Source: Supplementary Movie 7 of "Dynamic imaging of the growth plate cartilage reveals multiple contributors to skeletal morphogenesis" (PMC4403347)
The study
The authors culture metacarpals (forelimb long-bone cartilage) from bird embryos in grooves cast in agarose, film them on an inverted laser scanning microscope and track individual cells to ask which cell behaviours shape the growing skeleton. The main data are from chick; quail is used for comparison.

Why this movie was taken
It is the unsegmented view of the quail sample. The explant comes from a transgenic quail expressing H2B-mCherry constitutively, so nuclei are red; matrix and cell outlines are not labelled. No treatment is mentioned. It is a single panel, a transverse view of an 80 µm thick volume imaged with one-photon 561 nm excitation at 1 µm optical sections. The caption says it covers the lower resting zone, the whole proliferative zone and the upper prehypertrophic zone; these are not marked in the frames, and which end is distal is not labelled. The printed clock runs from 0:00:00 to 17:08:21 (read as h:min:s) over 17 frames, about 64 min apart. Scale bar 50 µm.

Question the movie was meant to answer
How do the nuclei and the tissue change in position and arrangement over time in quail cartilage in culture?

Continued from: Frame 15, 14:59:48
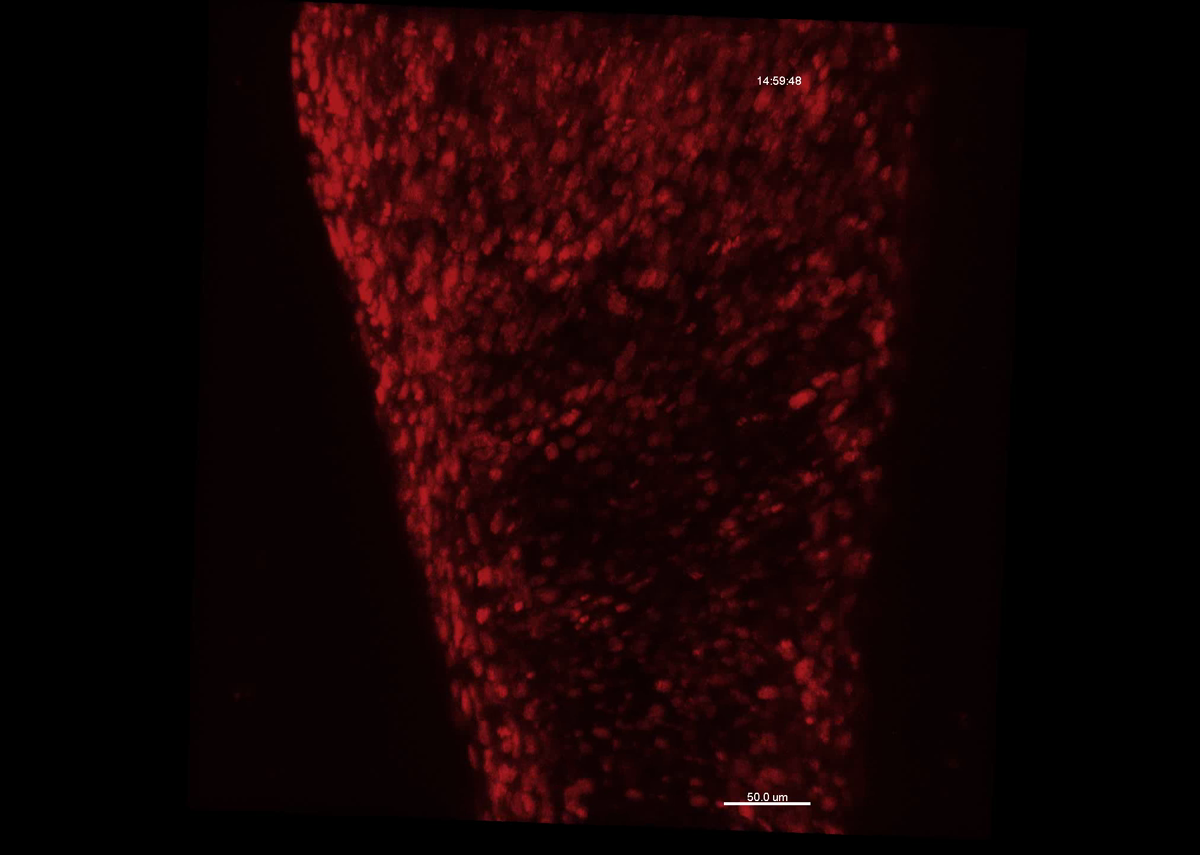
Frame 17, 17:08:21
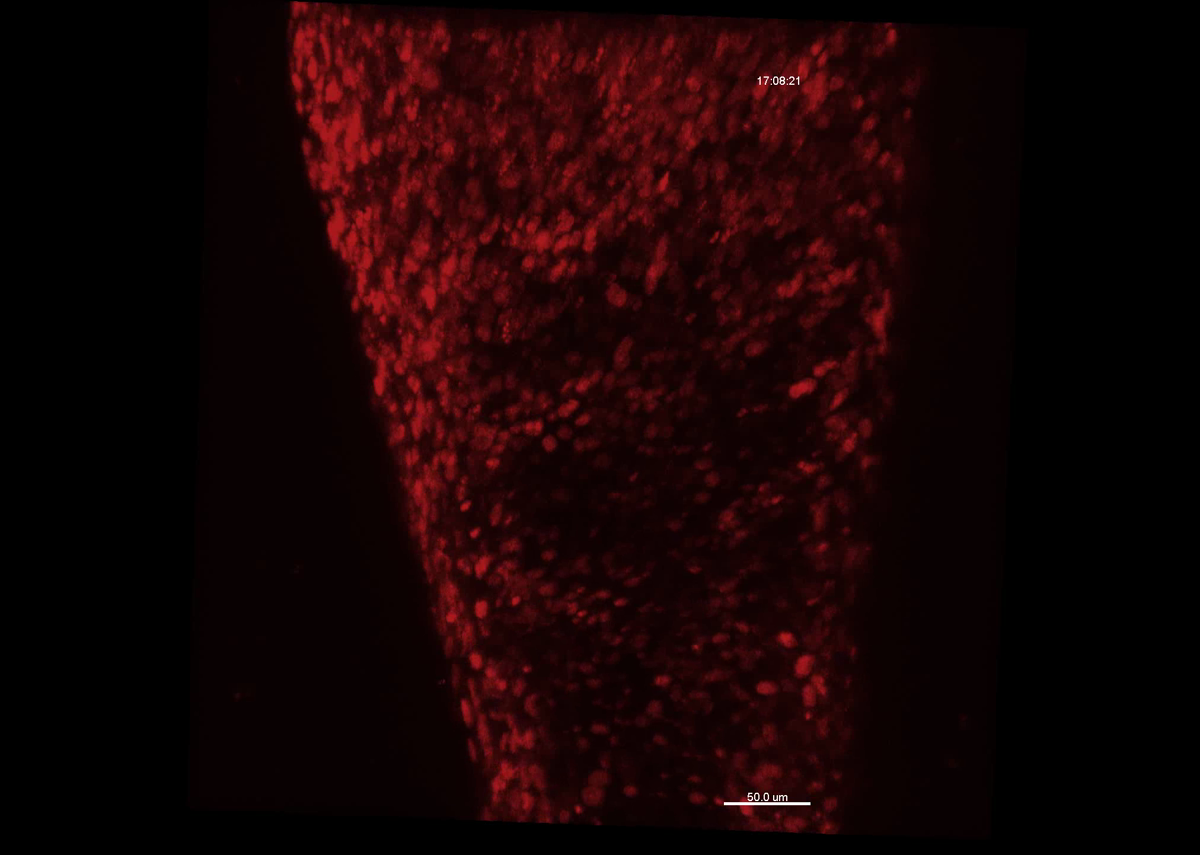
The cartilage is still lengthening, by about 1–2%, now through its middle and narrow parts, while the most crowded nuclei move as a block. Recognisable nuclei move about 6 µm toward the broad, probably resting, end in the crowded region, 4–5 µm in the middle and about 3 µm near the narrow end. The stretch is spread over both hours, and the shared shift of the narrow end is similar to before.

Neighbouring chondrocytes keep their oblique rows to the end. Over 17 hours, repeated small separations along the whole visible length therefore lengthen this tissue without visible intercalation or new columns. Matrix deposition and cell-volume gain are the likely drivers, but H2B cannot distinguish them. A faint daughter pair appears across the axis in the narrow part by 16:04:05. Most earlier pairs still lie side by side; one that began obliquely has turned more lengthwise, perhaps a partial pivot.

Just below the crowded zone, a broad nucleus or pair rounds up, then gives way to a lengthwise nucleus, perhaps through turning or replacement from another depth. One nucleus near the sloping flank looks granular, possibly dying or condensing chromatin.

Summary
A growth plate lengthens bone by turning cell division, matrix secretion and cell enlargement into directed expansion. In this quail explant, crowded, probably resting nuclei lie at the broad end. More widely spaced nuclei, many flattened obliquely, extend toward the narrower, probably prehypertrophic end. The tissue lengthens in every interval: by 2–2.5% in the first two hours, about 1% in the next two, least from 4:17:05 to 6:25:38 (0.5–1%), then roughly 1–2% per two hours to the end. The shared shift toward the broad end varies more: it stops from about 5 to 11 hours, when the narrow end slips slightly the other way, and then resumes. Crowded nuclei travelled about 45–55 µm in all, against about 20 µm near the narrow end, so the tissue between them lengthened by about 12–13%. Rows of neighbouring chondrocytes stayed recognisable throughout, which fits passive carriage by expanding matrix and cells, whereas flank cells, probably perichondrial, rearranged more. At least nine nuclei give way to daughter pairs, mostly lying across the bone axis. In mouse explants, extracellular area grows in proliferative and prehypertrophic–hypertrophic zones, but cellular area only in the latter (PMC6037772); H2B-mCherry cannot separate the two here.

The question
Largely answered. Comparing 0:00:00 with 17:08:21 shows that nuclei move toward the broad end and farther apart along the bone axis, in the crowded, middle and narrow parts alike. The broad and middle parts also widen by about 5%, the narrow part less. Oblique rows persist in every frame, with no obvious intercalation or new columns, so the arrangement stretches more than it reorganises. This is a short window: chick chondrocyte intercalation takes more than 48 hours to complete (PMC5634781). Divisions occur from 5:21:22 onward, and a companion view of the same explant marks eight of them. Overlapping nuclei in an 80 µm volume, possible tilt and unlabelled zones limit exact strain. How much division, matrix and cell volume each contribute remains unknown.

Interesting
1. Stretching and travel come apart. Between about 6 and 11 hours nuclei hardly move, yet the tissue lengthens at its usual rate because its ends part around a still zone. Push from outside the field, or friction in the groove, may set the travel while local expansion sets the stretch. I am confident about the difference, not its cause. Beads fixed to the agarose, several explants and varied groove width would test this.

2. Flank cells regroup while interior rows hold. A looser perichondrium may reshape around matrix-locked chondrocytes. Confidence is moderate, because depth shifts also change clusters. Membrane labelling with 3D tracking, with and without mild matrix digestion, would test it.

3. Daughters mostly stay side by side, some for more than ten hours, and only one pair, oblique from the start, turns clearly more lengthwise. In chick, sister cells can pivot into a column (PMC5634781), while embryonic mouse clones suggest that many rotations stay incomplete (PMC11509684). Quail daughters might pivot later, or only partly. Confidence is moderate: the pairs are clear, but few and seen in projection. Longer 3D tracking with a membrane label would test it.

